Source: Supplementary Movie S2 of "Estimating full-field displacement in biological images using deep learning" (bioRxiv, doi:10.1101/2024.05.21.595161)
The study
The authors develop DEFORM-Net, a neural network that estimates how far, and in which direction, each point of a microscopy image moves between two consecutive frames. They apply it to existing videos of living cells.

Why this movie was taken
It is a computed displacement map, not a raw fluorescence image. The source is a confocal video of two larval epithelial cells (LECs) in a Drosophila pupa, expressing GMA-GFP, a marker of F-actin (hh.Gal4>UAS.gma-GFP). The network used had not been trained on Drosophila images. Single panel: hue gives the direction of displacement between consecutive frames, and stronger colour a larger displacement; white means little or none. Colour does not show the amount of F-actin. No colour key is visible in the frames shown, so which hue means which direction is not given here. Source frames are 10 s apart; no clock is printed. Scale bar 10 µm. Identification rests on the file order and text, which pairs S2 and S3 as the phasor (colour) and vector (arrow) videos.

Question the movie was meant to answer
How does the F-actin network in these cells move over time, in which directions, and where?

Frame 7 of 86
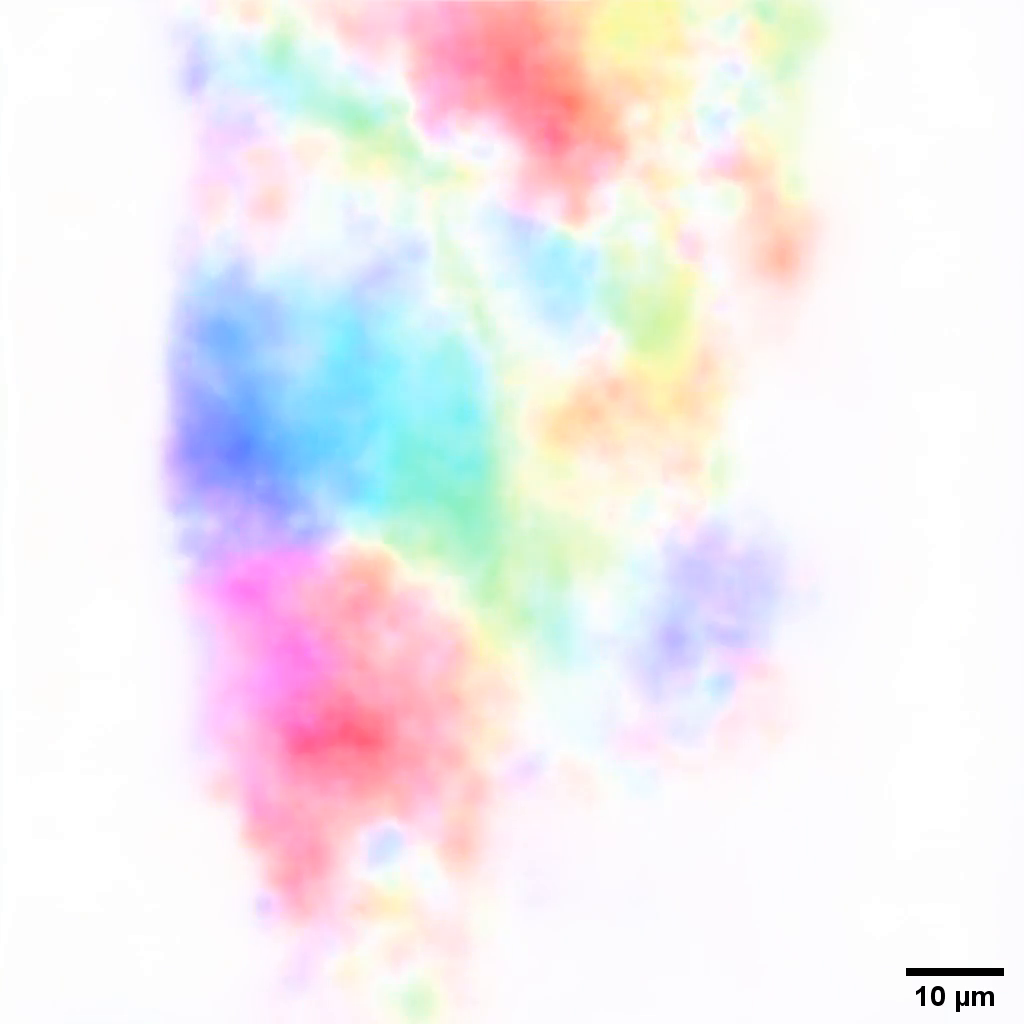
The system is the contractile actin network of larval epithelial cells (LECs), the large flat cells that cover the pupal abdomen until histoblasts replace them. In other work, LECs migrate and then constrict apically and leave the epithelium; their apical actomyosin contracts in pulses, with myosin II found in the actin foci (PMC7132776). Here hh.Gal4 drives GMA-GFP, the actin-binding domain of moesin fused to GFP, in posterior-compartment cells. The map reports how far, and in which direction, labelled actin shifts in 10 s, not how much actin there is. The movie asks whether the network moves as one sheet, in local flows, or in pulses.

At this moment the network is moving as several separate domains. In the first cell, two coherent regions, each roughly 30 µm across, move in nearly opposite directions and meet along a sharp line. The paired vector video shows which way: actin moves in toward the line from both sides and from the outer flank, and the line lies at the upper edge of an F-actin-rich region. The network is therefore converging, as at a contracting focus, not spreading or rotating. In the neighbour, across a bright curved junction, motion is weaker and patchy around a small actin focus. Another strong flow belongs to labelled cells beyond the upper end. The blank surroundings are dark in the paired video, so they are mostly unlabelled rather than still.

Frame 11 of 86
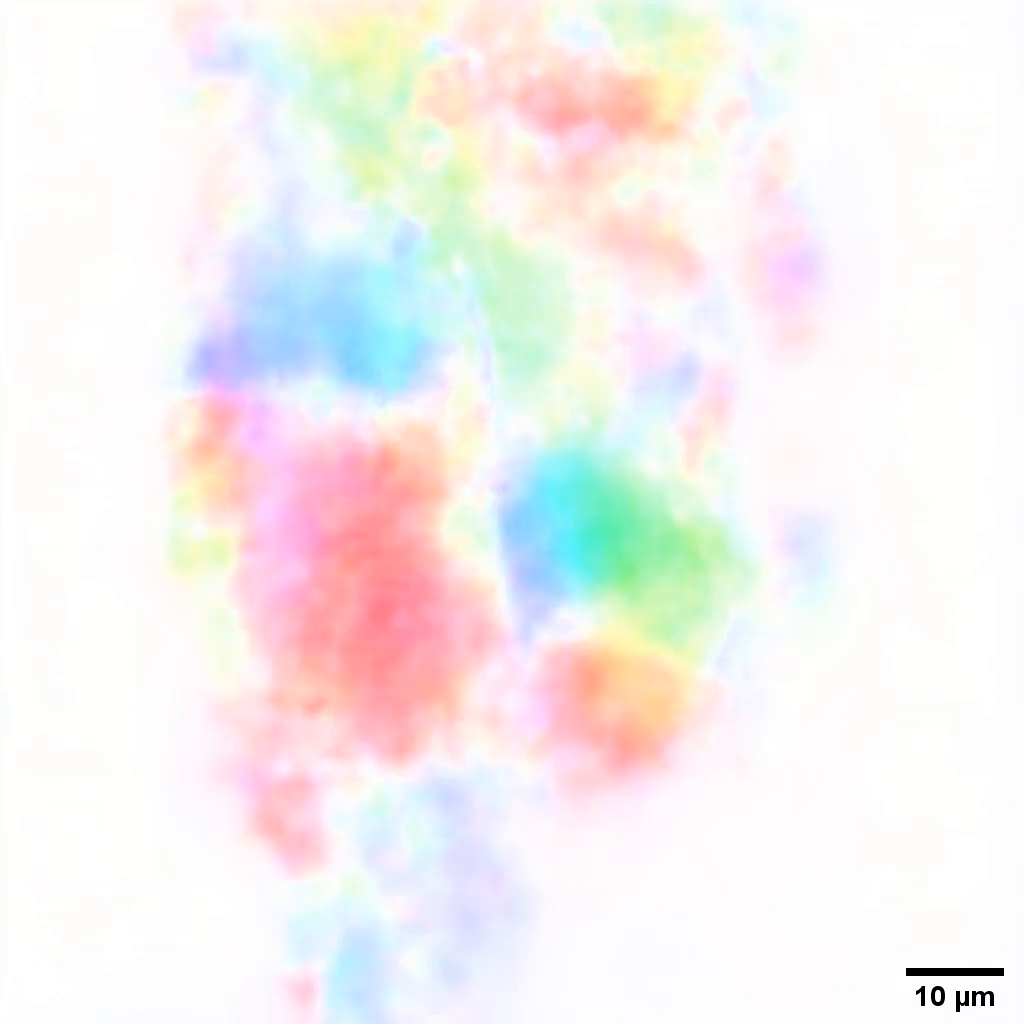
The network is passing contraction from place to place: one flow pair shifts and weakens while another starts beside it, which favours local pulses over a sheet moving as one. Over about 40 s, the line where the first two opposing domains converge moves roughly 15 µm into the upper domain. That domain shrinks and fades while the lower one advances. The line moves at nearly 0.4 µm/s, while the actin itself moves at no more than about 0.1 µm/s, so the flow cannot simply be carrying the focus. Probably new cortex is recruited ahead of the line, as myosin II activity builds on one side and decays on the other.

Beside it, weak, mixed motion becomes a strong flow within 20–30 s, with an opposing domain below and directions fanning around their junction. Actin moves inward there, so this is probably a new actomyosin pulse in the neighbour. Its abrupt side border lines up with a thin seam in the motion, which follows the bright actin-rich junction between the two LECs in the paired video. The neighbours are therefore pulsing out of step.

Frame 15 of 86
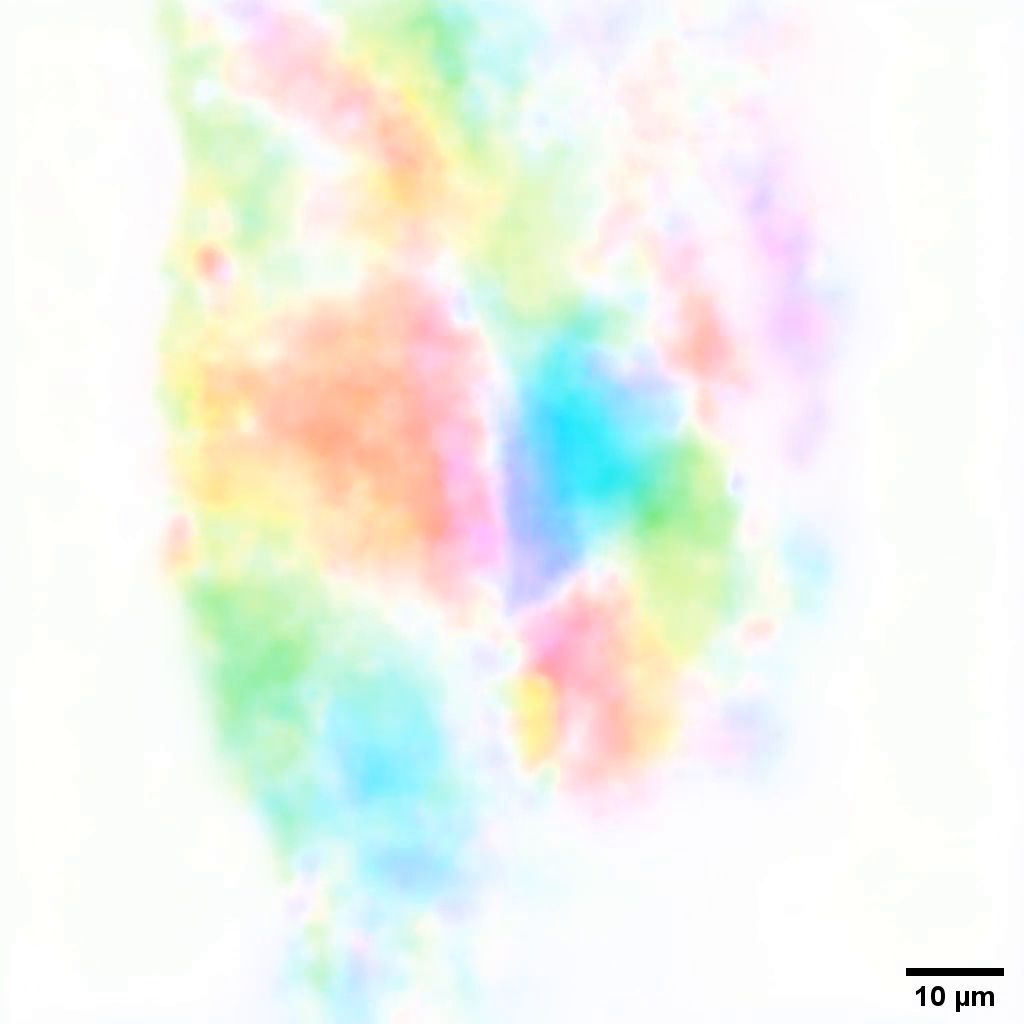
The two LECs are now in opposite mechanical phases: the neighbour's network converges while much of the first cell's parts. In the first cell, the converging line climbs another 5 µm or so before the upper opposing domain fades out over about 30 s, so the focus travelled and then ended. The once-lower, upward flow is left above, and a downward flow strengthens below it, so actin moves apart between them.

The neighbour keeps its opposing domains throughout, with their meeting line shifting only a few micrometres, so its pulse lasts at least 40 s. Actin moves inward there and, in the paired video, gathers into a bright focus. Probably the first cell's old focus is dispersing, perhaps while its cortex relaxes or is stretched, as myosin II pulls the neighbour's actin inward. In other work, LEC foci disassemble with actin flowing away from them (PMC7132776).

The seam persists between them. Along roughly 20 µm of it, the two cortices move in nearly opposite directions, and only a short stretch lower down matches. The pull is therefore not visibly carried across most of the junction at this moment.

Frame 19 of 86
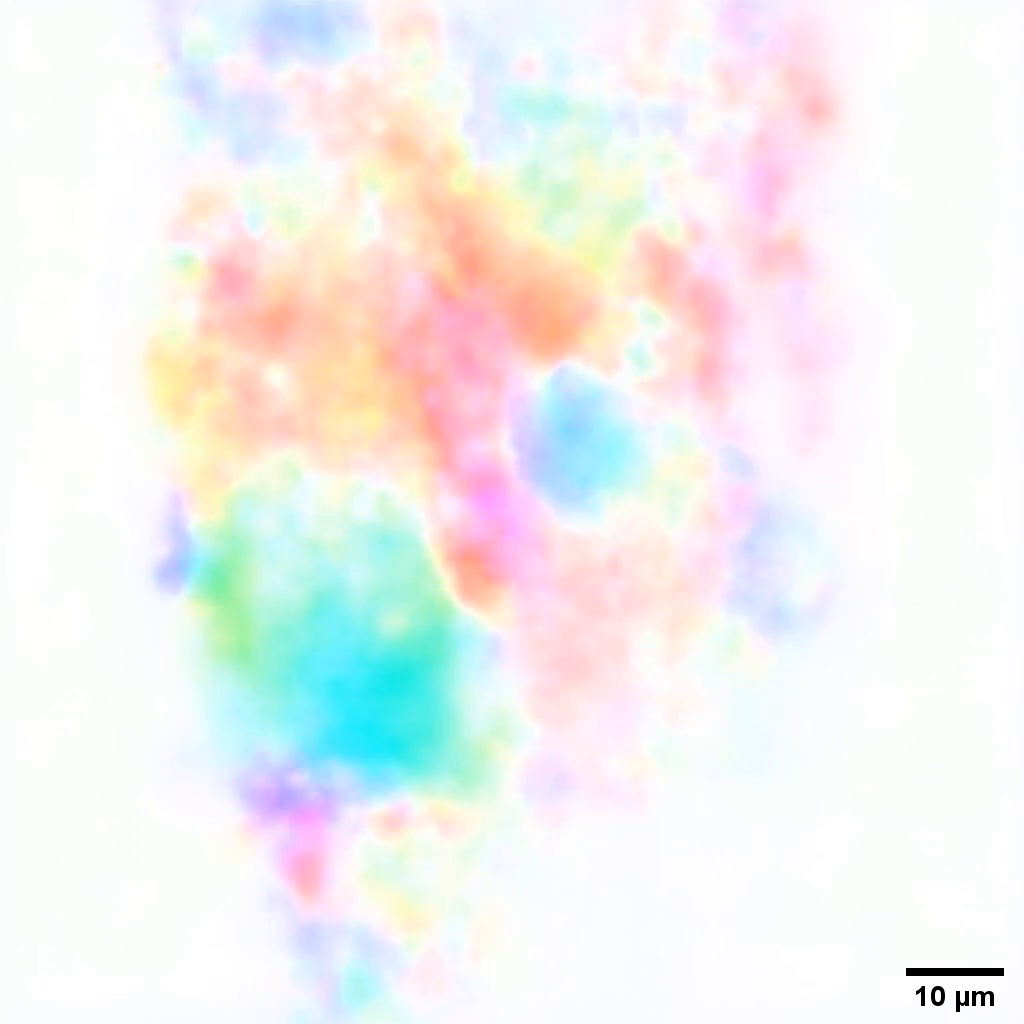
The two LECs remain out of phase, but the leading role has switched: the neighbour's pulse is dying while the first cell's opposing flows sharpen. In the neighbour, the upper flow shrinks from about 30 to 16 µm long over 40 s, and the lower one pales into slow movement, so this episode lasted more than a minute. Its actin stays gathered in a bright focus in the paired video, so inflow stops before the focus disperses. In the first cell, the lower flow strengthens most in the last 20 s, and the edge where it parts from the upper flow shifts up by roughly 10 µm.

This weakens my suggestion that the neighbour was passively stretching the first cell, since passive motion should fade with the pull. The first cell's flow runs toward its lower end, where a small opposing flow now meets it. Actin is therefore starting to converge there, and a second focus, probably driven by myosin II, fits better than simple recoil.

Similar motion now spans the upper seam and a stretch lower down, suggesting that the junction and both cortices move together there.

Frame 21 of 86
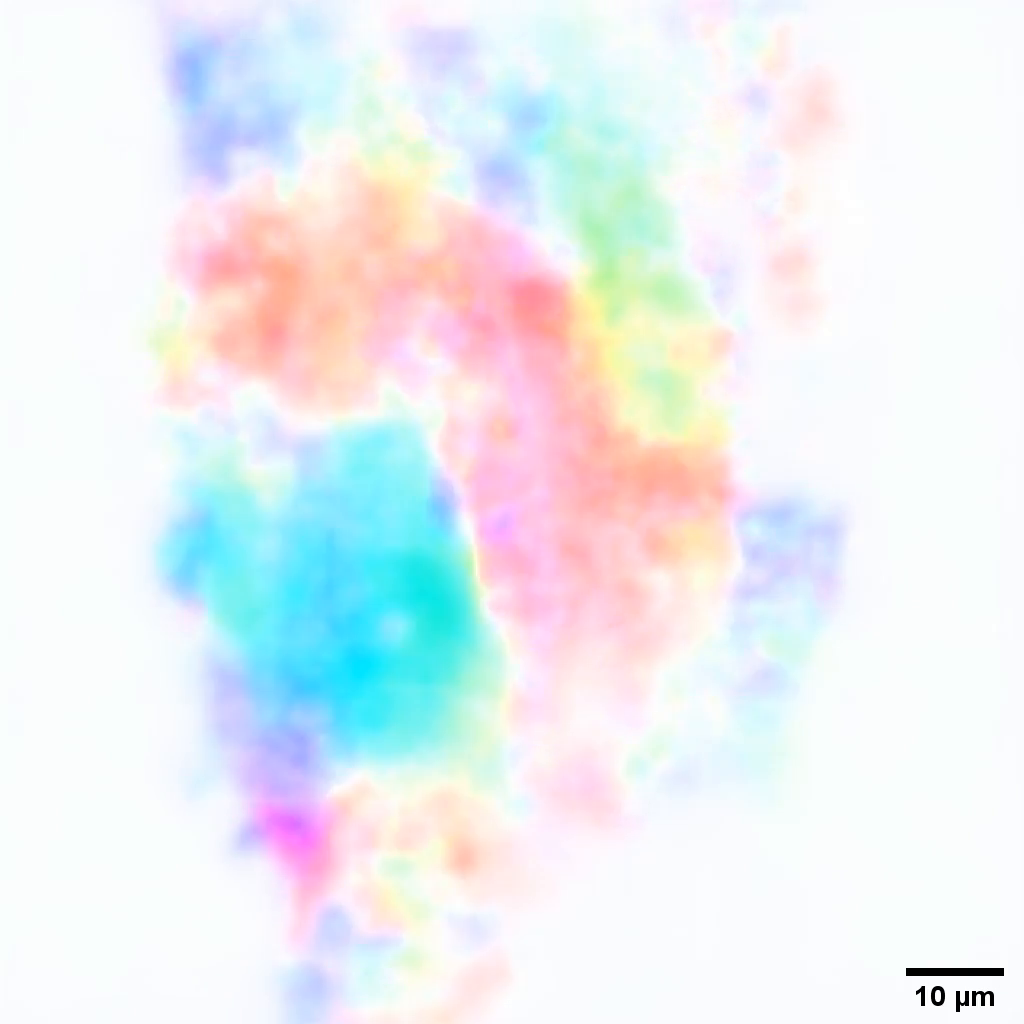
The neighbour's lower pulse has ended, and most of its labelled actin now travels one way, toward the upper end. Its shrinking upper flow is lost within 10 s; over the next 10 s actin there joins the lower flow, forming a strip roughly 40 µm long. Simple elastic recoil should reverse both halves, but only the upper half reverses. A new focus near the upper end accounts for this: a differently directed flow grows there and converges with the strip, so actin left from the old focus is probably being drawn to the new one by myosin II.

The first cell continues its own episode: its lower flow becomes more uniform and runs into the converging lower end, while its upper edge shifts up by roughly another 7 µm. Its upper flow merges with the neighbour's into one arch, so the two cortices move together there. Lower down, they move nearly oppositely across a sharp border extending to over 30 µm. That border lies about 4–7 µm inside the first cell, and the actin beside the junction moves with the neighbour. Any shear is therefore mainly within the first cell's cortex, not at the junction.

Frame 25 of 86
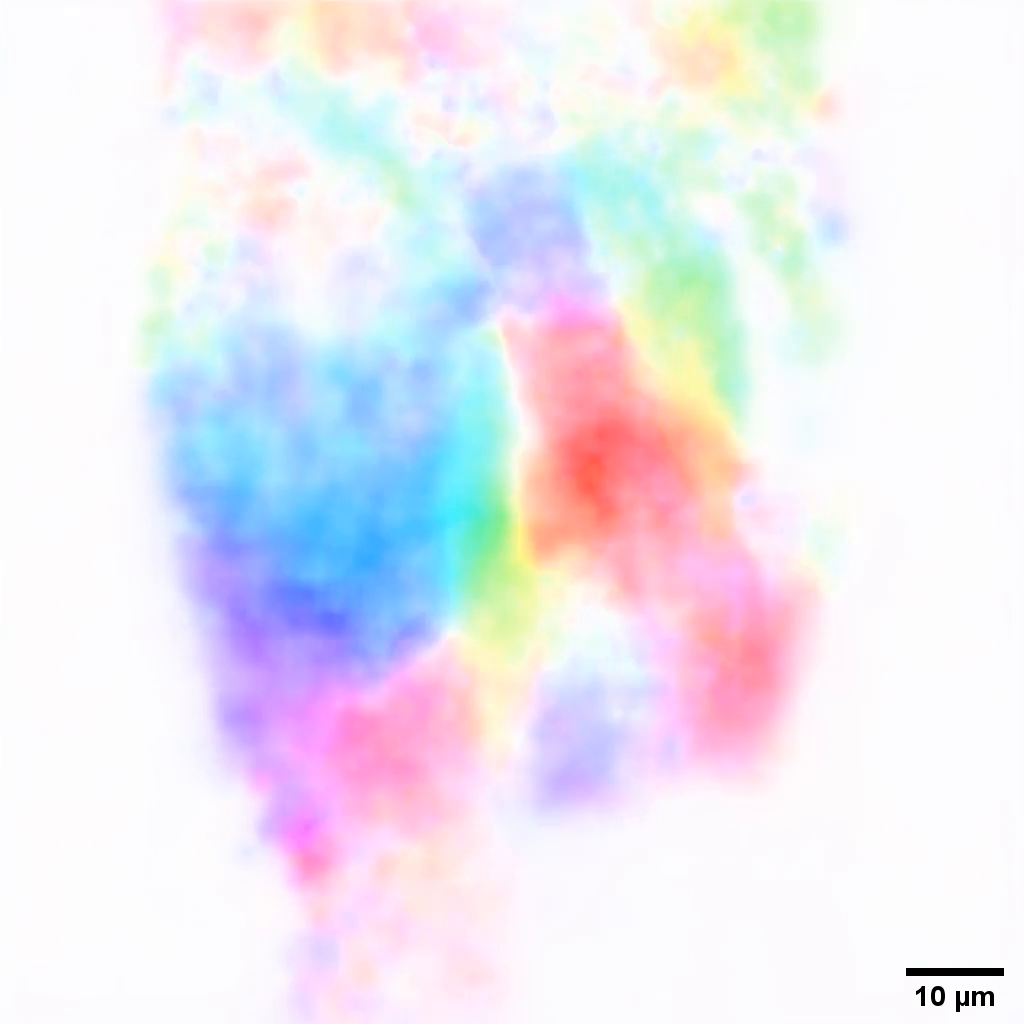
The neighbour's strip shortens as its actin gathers toward the upper focus: it condenses over 30 s into a strong flow about 20 µm across, while actin below slows and partly opposes it. The motion peaks, then eases in the last 10 s, when actin along the outer lower margin also starts moving. Directions run through a full cycle around the neighbour's upper end, pointing inward, which confirms the focus I suggested there.

In the first cell, the upper flow dies away and the lower one turns, as its upper edge advances about 8 µm. An opposing flow at its lower end strengthens, and directions now cycle there too. Actin converges at both foci, unlike the opposite phases earlier. Probably myosin II activity has been renewed at different ends of the two cells. The first cell's converging line has already risen some 13 µm, with F-actin gathered behind it in the paired video.

The arch joining the cells has gone, but opposing motion persists along the upper seam, so their coupling looks transient.

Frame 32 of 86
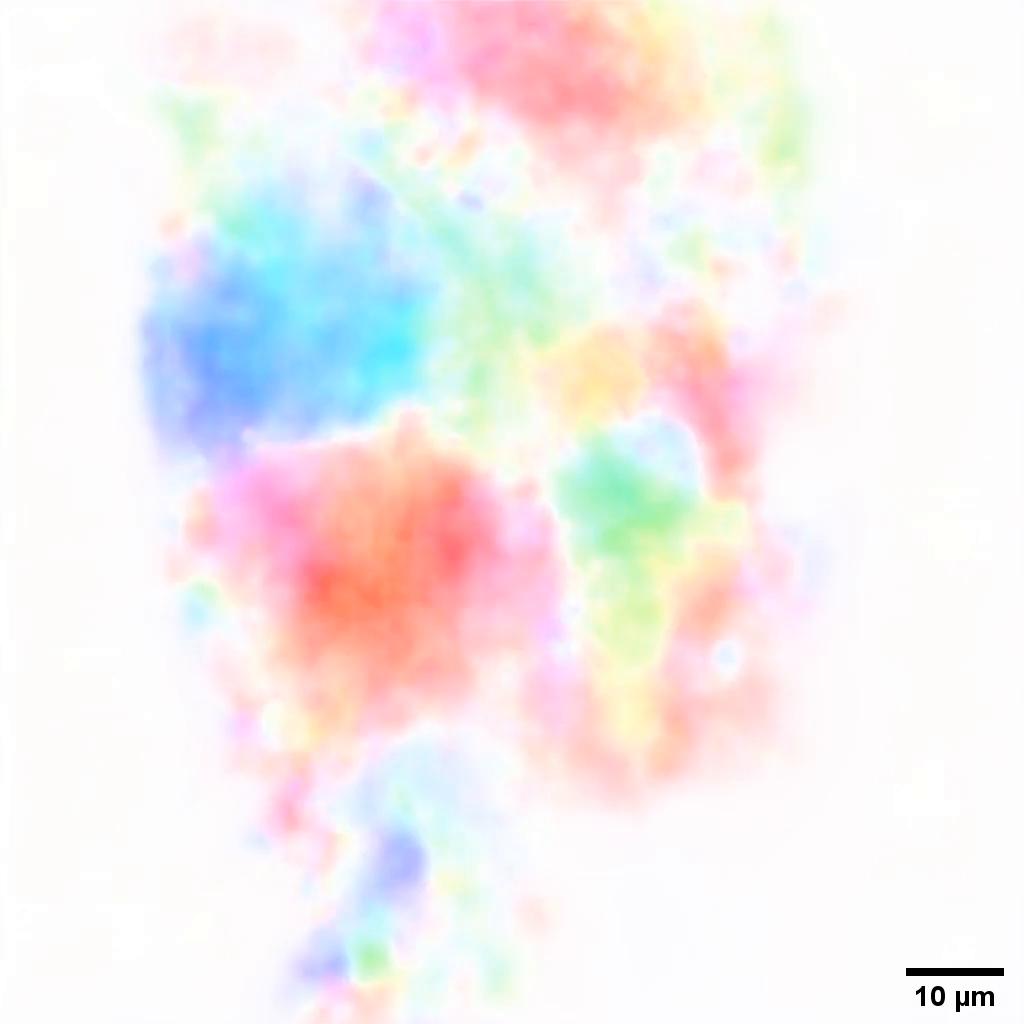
The first cell's pulse now dominates, and its converging line, where the two opposing flows meet, sweeps about 22 µm toward the cell's upper end in 70 s (roughly 0.3 µm/s). The lower-end flow I called an opposing one grows to nearly 30 µm across, strongest around 40–50 s in, then spreads and eases slightly. Actin in mid-cell reverses direction as the line passes, while the flow above extends into formerly quiet cortex. This is a contraction front travelling through the network. The actin itself moves at no more than about 0.1 µm/s, so advection alone cannot carry the front; probably myosin II is recruited ahead and lost behind. In the paired video F-actin is denser behind the line than ahead of it.

The neighbour's inflow fades within 50 s to a weak arch and its upper opposing flow disappears, though its upper actin focus is then at its brightest in the paired video. The two foci did not stay in step. In the last 10 s, oppositely directed actin strengthens below the arch, possibly a new pulse.

Sharp opposition is lost along the upper seam and reappears lower beside the growing flow, so the mismatch between the cells tracks their local pulses.

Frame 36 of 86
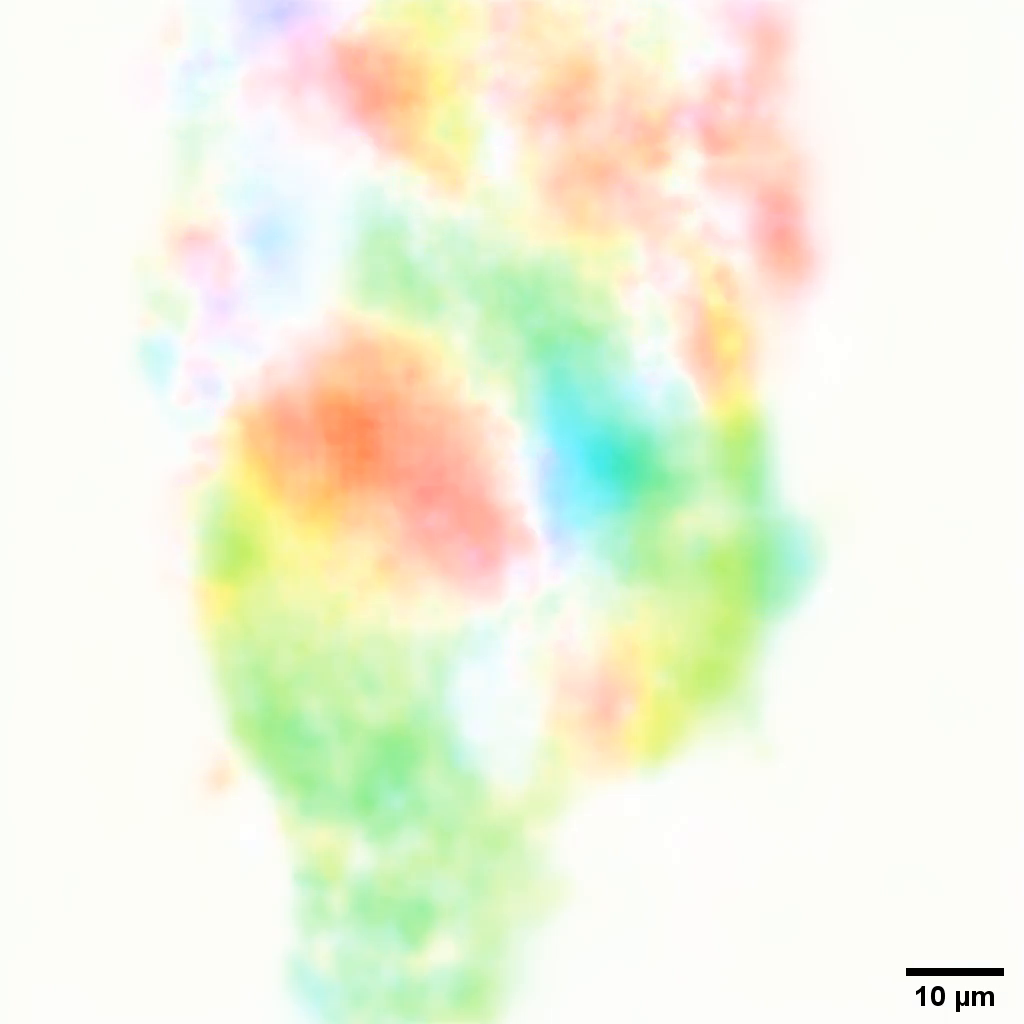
The neighbour is now running the new contraction pulse I suspected. Within 20 s, its small flow below the arch becomes part of a fan whose directions run through the full cycle, and it strengthens further over the next 10 s. Actin moves inward there, so both networks converge, probably with myosin II active in each. This focus lies well below the neighbour's previous one, while actin leaves the older, upper focus.

The first cell's pulse peaks in the first 10–20 s and then eases. Its converging line keeps climbing, another 11–13 µm in 40 s and so still about 0.3 µm/s, and the opposing upper flow shrinks to a strip along the outer edge, then nearly vanishes, as if the travelling front is running out of network to draw in. The two flows stay sharply mismatched across the seam.

Two shared steps interrupt this. In the first 10 s, actin in the tail, outer edges and first cell shifts to one side by up to about 0.4 µm. In the last 10 s, the tail, outer margin and junction shift back the other way. Cortical flows persist through both, so whole-tissue or sample movement probably adds to these steps, and I would not read either as a new contraction.

